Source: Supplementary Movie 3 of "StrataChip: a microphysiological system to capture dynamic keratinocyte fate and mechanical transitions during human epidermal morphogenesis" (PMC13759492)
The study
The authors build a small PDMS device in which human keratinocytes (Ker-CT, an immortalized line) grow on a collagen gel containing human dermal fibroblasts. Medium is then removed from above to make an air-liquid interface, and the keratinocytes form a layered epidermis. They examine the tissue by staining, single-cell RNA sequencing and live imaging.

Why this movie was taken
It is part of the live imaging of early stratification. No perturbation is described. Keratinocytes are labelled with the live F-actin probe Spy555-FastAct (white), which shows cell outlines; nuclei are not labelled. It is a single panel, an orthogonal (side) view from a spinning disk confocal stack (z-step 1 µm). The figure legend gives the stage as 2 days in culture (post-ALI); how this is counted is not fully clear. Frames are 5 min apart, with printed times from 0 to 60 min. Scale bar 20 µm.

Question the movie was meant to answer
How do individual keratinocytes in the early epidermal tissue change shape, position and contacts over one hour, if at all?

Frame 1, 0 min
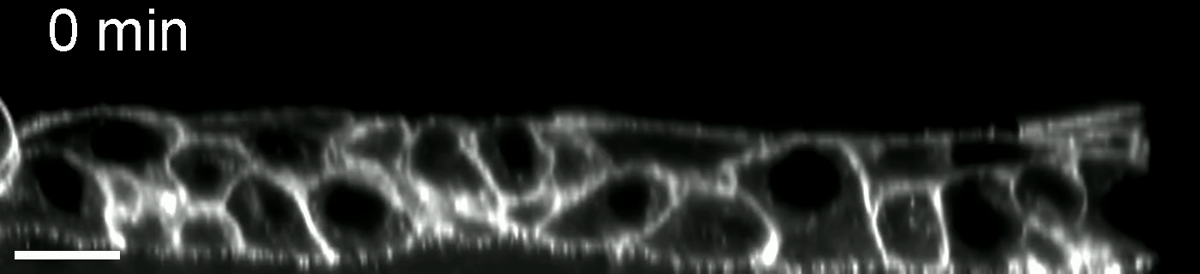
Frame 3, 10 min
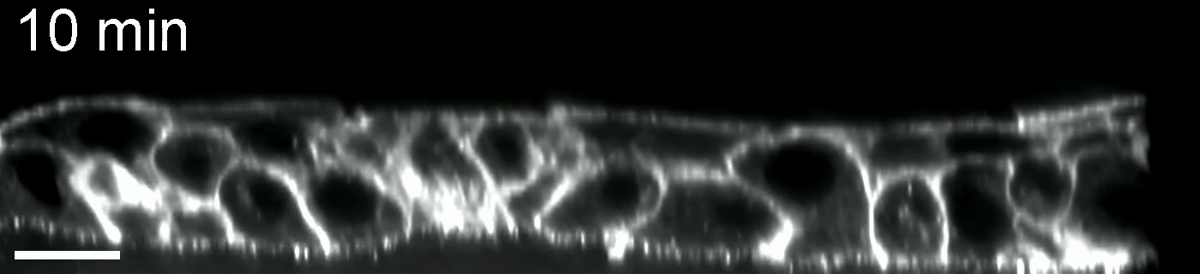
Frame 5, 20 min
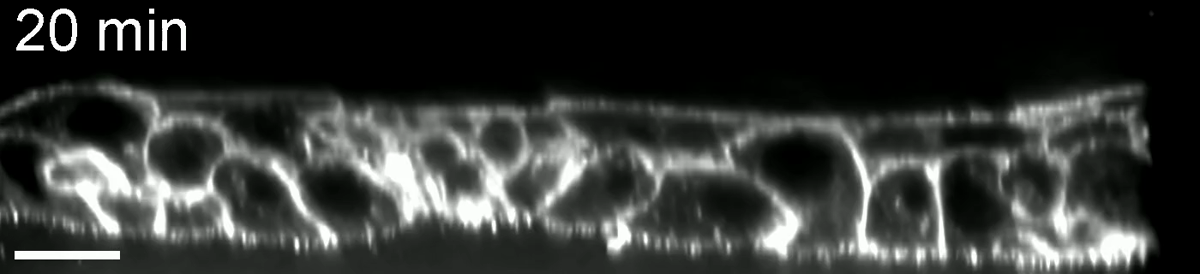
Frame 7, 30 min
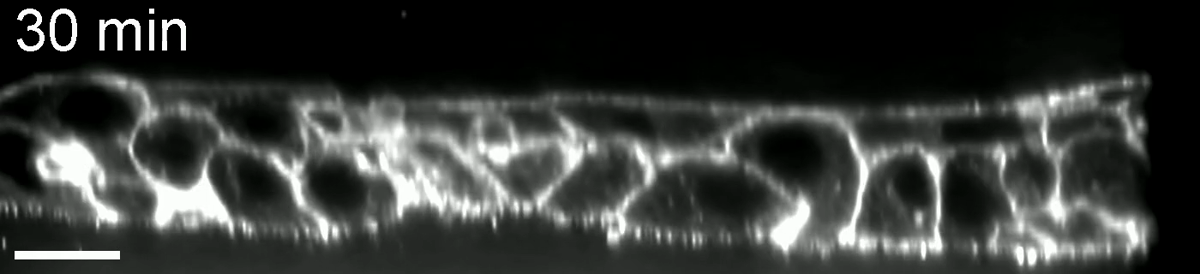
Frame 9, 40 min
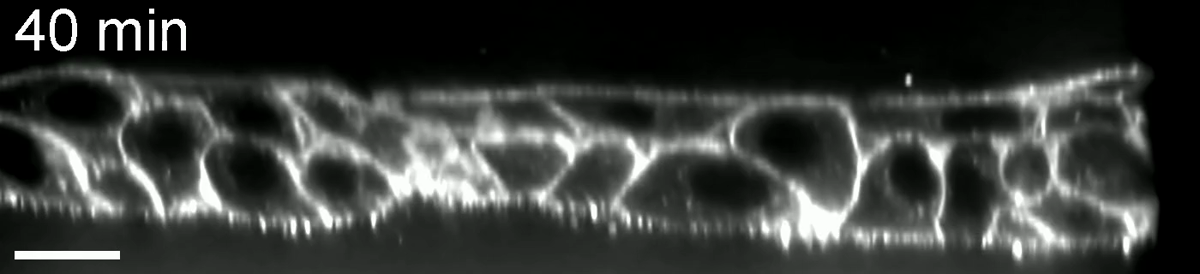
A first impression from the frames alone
The base closes before the cell rounds and lifts: a delamination sequence that runs from the bottom up. Seen: the open base narrows steadily from about 17 to 7 µm by 30 min and is closed by an F-actin-rich patch at 35 min. Only after that does the underside lift, the cell round, and a stalk form (40-60 min). The nuclear region gains only about 2 µm over the local collagen. Established: basal cells leave the matrix during stratification, and narrow basal processes are known in delaminating cells. Inference: matrix contact is lost first and the body rises later, so constriction or displacement at the base would be the first step rather than upward pull from above. Mitotic rounding is a rival, though no furrow forms by 60 min.

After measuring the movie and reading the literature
Skin cell's foot closes in one slice
In one side-on slice of one human skin cell, the foot on the collagen closes before its underside lifts, but the authors' own 3D view of that event shows most of the visible underside still present at that time, so a "base first, body later" order is not established.

First, what is missing. The claim needs contact area over time in 3D, more than one cell, a DNA label and, for mechanism, a perturbation or myosin marker. None is available. The nearest available test is the authors' own bottom view of the same event, and it does not support the claim. Everything here concerns one cell.

The authors present this cell as their example of delamination. In the printed side view the reader's order is real. The foot, 22 µm wide just above the collagen, narrows to 10 µm by 30 min and is closed at 35 min; the underside then lifts to 8 µm and the outline rounds. More distant walls stay put.

From below, the cell is a long crescent. Its visible underside is 351 µm² at the start and still 308 at 35 min, when the section reads zero; it falls to 139 by 60 min. The loss comes mainly from two arms, while the central part is kept until 50 min. I infer that the section cuts an arm or margin. A neighbour advancing where one arm was fits the compartment that appears under the cell.

Several results cut against my reading. No line through the reconstruction reproduced the section widths. The arms lose 36% and 24% of their area before the lift, as a base-first order would also predict. The bottom view counts any underside not hidden by other cells, so contact could be lost earlier. Growth seen from above is 28-62% by 35 min depending on the mask, and controls change too, so its timing is unsettled.

Other parts of the claim are weak. The nuclear shadow rises 1.5-2 µm during narrowing, less than the neighbouring cell's top. The bright patch is clipped and has equals elsewhere. Constriction and displacement are untested, and mitosis is not excluded. In Movie 6 one possible second case has a round body before its foot narrows, if the two are one cell.

Progressive loss of attachment without division is already the source's statement. A narrow basal process on a 30-60 min scale is described in mouse embryonic skin (PMC13120672), and footprint loss with suprabasal spreading is measured in adult mouse skin (PMC9729105). What remains is a fair description of one slice and a caution about ordering events from one plane.

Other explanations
1. True base-first detachment (reader's inference), about 20%. For: smooth two-sided narrowing; arms shrink before the lift; the 3D view may overcount contact. Against: underside -12% at 35 min and core kept to 50 min; the nuclear rise, such as it is, occurs during narrowing.
2. Active basal constriction by actin, about 5% as shown here. For: bright signal fills the foot at 35 min. Against: clipped and not unique in the section; a wall cut tangentially would look the same; no myosin marker. Untested.
3. Displacement by neighbours, compatible with the best explanation. For: blue cell advance. Cause and consequence cannot be told apart. Untested.
4. Mitotic rounding, about 10% as a contribution. For: rounding from 40 min. Against: no furrow by 60 min, a nuclear shadow persists, and the authors call the event independent of mitotic division. Not excluded: no DNA label, no later frames.
5. Drift through the plane alone, under 5%. Against: neighbour walls stay in place and Movie 5 independently shows the underside shrinking by 60 min.

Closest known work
Nearest: PMC13120672 (passages opened): live side views of mouse embryonic epidermis; delamination in 30-60 min with "a narrow basal process", consistent with progressive loss of basement membrane adhesion. Same morphology and time scale; differs in species and explant; the passages read give no 3D footprint time course.
PMC9729105 (passages opened): adult mouse; basal cell-ECM contact (72 cells) and suprabasal spreading (68 cells) both measured before exit, over about 36 h, without obvious ring-like actin or myosin. Direct quantitative precedent; far slower and in vivo.
PMC8163813 (passages opened): nuclear-label time lapse of delaminating cells in mouse skin rolls; no cell outlines.
PMC5849617 (passages opened): human keratinocytes; Dsg1/Arp2/3 actin remodelling lowers junction tension and promotes delamination; a different actin mechanism.
Left as new: only the possible arm-by-arm withdrawal around a kept core, in 1 cell, from the authors' own published reconstruction.

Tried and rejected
Automatic basal-edge tracing failed at 0 and 40 min near x = 700; replaced by a line fit and a puncta-band measure. A first nuclear-height measure was discarded because the base row locked onto bright structures above the base. The left-neighbour nuclear control is unusable (values pinned to the search limit, then a jump). Matching the section to a line in Movie 5 failed to give a unique or close match. Blue-cell areas jump where labels merge, so only line widths are used; the filter in a check failed for blue and gave outliers for purple. The outlined areas in Movie 4 reach the box edge in 12 of 13 frames, so they are rough. Patch brightness is clipped and mean brightness nearly doubles by 30 min, so intensity trends were not interpreted.

